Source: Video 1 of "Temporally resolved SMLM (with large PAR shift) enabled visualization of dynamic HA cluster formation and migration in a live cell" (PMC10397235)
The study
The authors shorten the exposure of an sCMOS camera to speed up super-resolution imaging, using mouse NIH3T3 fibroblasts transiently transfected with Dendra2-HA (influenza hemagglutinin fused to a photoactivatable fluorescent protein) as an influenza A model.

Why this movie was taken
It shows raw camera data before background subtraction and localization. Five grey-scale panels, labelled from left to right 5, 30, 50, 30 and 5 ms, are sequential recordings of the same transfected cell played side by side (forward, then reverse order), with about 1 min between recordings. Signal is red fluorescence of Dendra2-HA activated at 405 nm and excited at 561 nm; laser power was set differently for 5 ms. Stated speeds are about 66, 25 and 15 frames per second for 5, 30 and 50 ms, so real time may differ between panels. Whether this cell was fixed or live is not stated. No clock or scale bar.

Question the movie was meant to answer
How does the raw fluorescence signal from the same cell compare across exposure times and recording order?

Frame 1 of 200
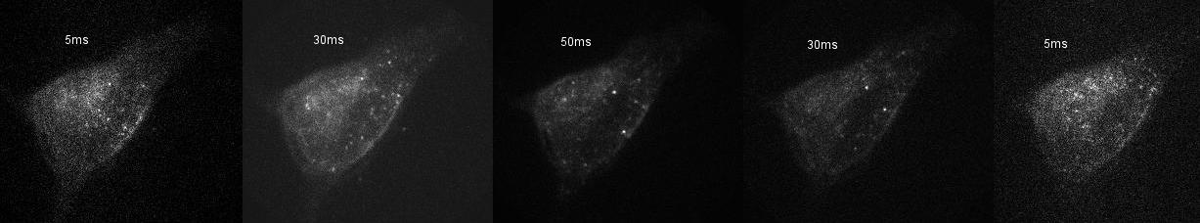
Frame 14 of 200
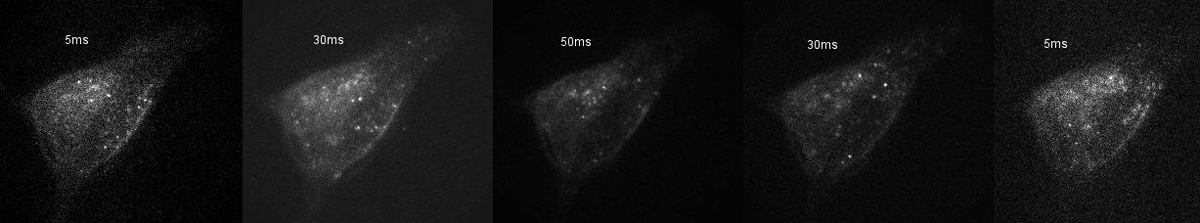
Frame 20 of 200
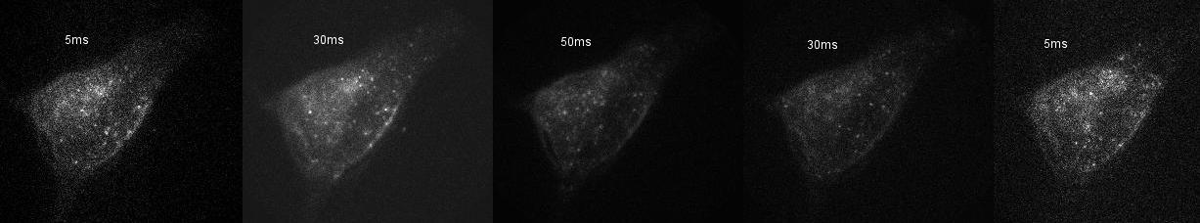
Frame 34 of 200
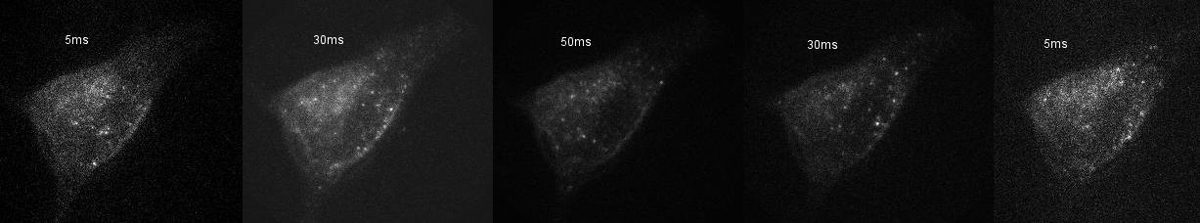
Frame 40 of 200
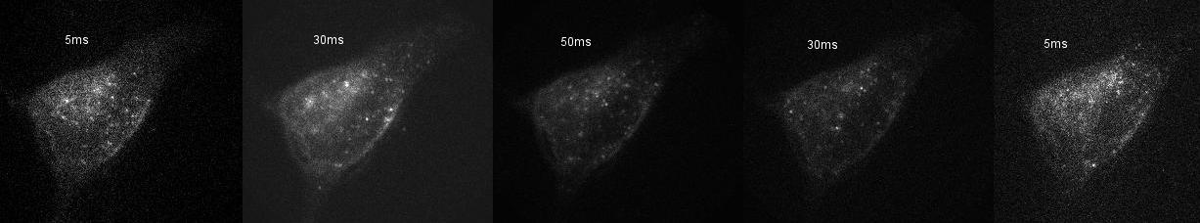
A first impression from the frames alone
Haze falls between repeats while the number of blinking emitters barely changes. Per the notes' measurements: relative to emitter brightness, haze falls roughly 30-40% between the 30 ms recordings and 15-20% between the 5 ms ones, while emitters per frame stay near 26 and 25, and 21 and 19. Inference: haze and counted emitters draw on partly different pools. The haze could contain bleachable autofluorescence, out-of-focus red Dendra2 accumulated earlier, or medium fluorescence, while puncta are replenished by 405 nm conversion. A caution: the first 30 ms recording has a visibly raised off-cell background and the second does not, so display scaling or illumination may explain part of it. It is also odd that the 5 ms pair, which is separated by more recordings, loses less.

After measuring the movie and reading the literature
Haze fades; steady spot count is partly thresholding
In one cell the diffuse glow fades between repeat recordings, but in one of the two matched pairs (30 ms) the seemingly steady number of blinking spots is a by-product of judging each recording against its own noise, while in the other pair (5 ms) a small difference remains that the video cannot settle.

What cannot be tested comes first. There is no untransfected cell, no recording without 405 nm light, no power log and no 16-bit data, so the source of the haze is not established. The evidence is one cell and two matched pairs of clips; the second movie is clipped to black and does not decide.

Seen: the haze falls in both pairs. After subtracting each panel's black level, cell-body haze is 0.59 of its first value at 30 ms and about 0.85 at 5 ms; relative to rank-matched emitter brightness, 0.68 and 0.86, as the reader said. Off-cell medium changes by only a few per cent in most patches, so simple contrast scaling is unlikely.

Seen: the flat count is partly made by the threshold. Judged against its own noise, each panel gives similar numbers, 17.65 and 16.65 at 30 ms, 12.3 and 11.9 at 5 ms. But haze brings noise, and added noise alone takes the second 30 ms count from 16.6 to 11.9. With noise matched and one brightness cut-off, injected artificial spots are recovered equally in both panels, so the comparison is fair. Real spots at 30 ms then fall to 0.67 (0.62-0.73) on the medium ruler, against haze 0.61, and to 0.77 (0.71-0.84) even at the reader's scaling. So in 1 of 2 pairs the count clearly falls.

The 5 ms pair speaks against a complete dismissal. Counts stay above haze at all seven gains tried; on the medium ruler 0.94 (0.85-1.04) against 0.82, and at lower gains counts even rise. The central half agrees (both about 0.81) but the outer half does not. The ruler is only about three grey levels, so I leave this gap unresolved.

Inferred, untested: bleaching of red Dendra2 and autofluorescence explains fewer spots and less haze without separate pools at 30 ms. I put the threshold-and-scaling account of the dissociation at about 70%, two pools at about 20%.

The paper reports nearly constant localized totals and none of its figures plots haze. PMC4051587 already says background hides Dendra2 spots; bleaching before imaging is practised. A related paper reports negligible bleaching effect in similar cells, which does not favour my account. What is left as new is a small 5 ms gap in one cell.

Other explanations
1. Two pools (bleachable haze, 405 nm-replenished spots). For: 5 ms gap at every gain tried, 0.82 against 0.94 on the medium ruler; small 30 ms gap at gain 0.87. Against: medium-ruler 30 ms haze and count nearly agree (0.61, 0.67), and both lose more in the central half (spots 0.61 near, 0.79 far; haze about 0.58, 0.64). In the central half at 5 ms they agree too (0.81, about 0.81), but the outer half does not (1.42 against about 0.83). About 20%.
2. Display contrast or black level makes the haze fall. Against: offsets removed; medium gain near 1; 30 ms loss depends on position at matched brightness (r 0.44-0.70 in 4 of 5 classes, 0.04 in the brightest), which one contrast curve cannot do. At 5 ms that test is mixed (r -0.68 to 0.62), so it does not exclude a curve there. About 5%.
3. Laser power or focus change. Against: power alone scales medium, haze and spots together; spot width unchanged. Powers were not logged: Methods give 49 mW for 561 nm except 20 mW at 5 ms, Fig. S5-1 gives 20 mW at all exposures. About 5%.
The 5 ms pair losing less despite more recordings between: different steady state at other laser powers is possible; inference, untested.

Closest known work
Nearest: PMC4051587 (opened, passages). Dendra2-actin in fixed mammalian cells: bleaching, blinking and conversion yields under 561 and 405 nm, and the statement that autofluorescence or out-of-focus noise may prevent detection of many spots. Same: protein, mechanism of bleaching, detection bias. Differs: no repeat-recording comparison of haze and counts. Left as new: only an unresolved 5 ms gap in one cell.
PMC2939896 (opened, passages): autofluorescence and co-activated out-of-focus fluorophores as background; 6,000-10,000 frames sometimes spent on bleaching first. Differs: EGFP, chromosomes.
PMC5698547 (opened, passages): photobleaching reduces autofluorescence before STORM. Differs: cyanobacteria, plants.
PMC11666785 (opened, passages): partly the same authors, Dendra2 in fixed NIH3T3; reports negligible effect of bleaching during acquisition, which does not favour a large loss of spots. No haze measure in the passages read.
PMC4070983 (opened, passages): PAmCherry1; not close.

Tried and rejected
Photon-transfer gain: curves not linear, mixed with compression and blinking (0.80 and 1.14). Brightness-shape gain: unstable at 30 ms (1.12-1.25) and 0.90-0.94 at 5 ms. Rank gain as an independent ruler: circular. Trend within clips: -7% (50 ms), -3 to -5% (both 30 ms and second 5 ms), +2% (first 5 ms); position of the clip in the full recording unknown. Haze level in movie 2: clipped.

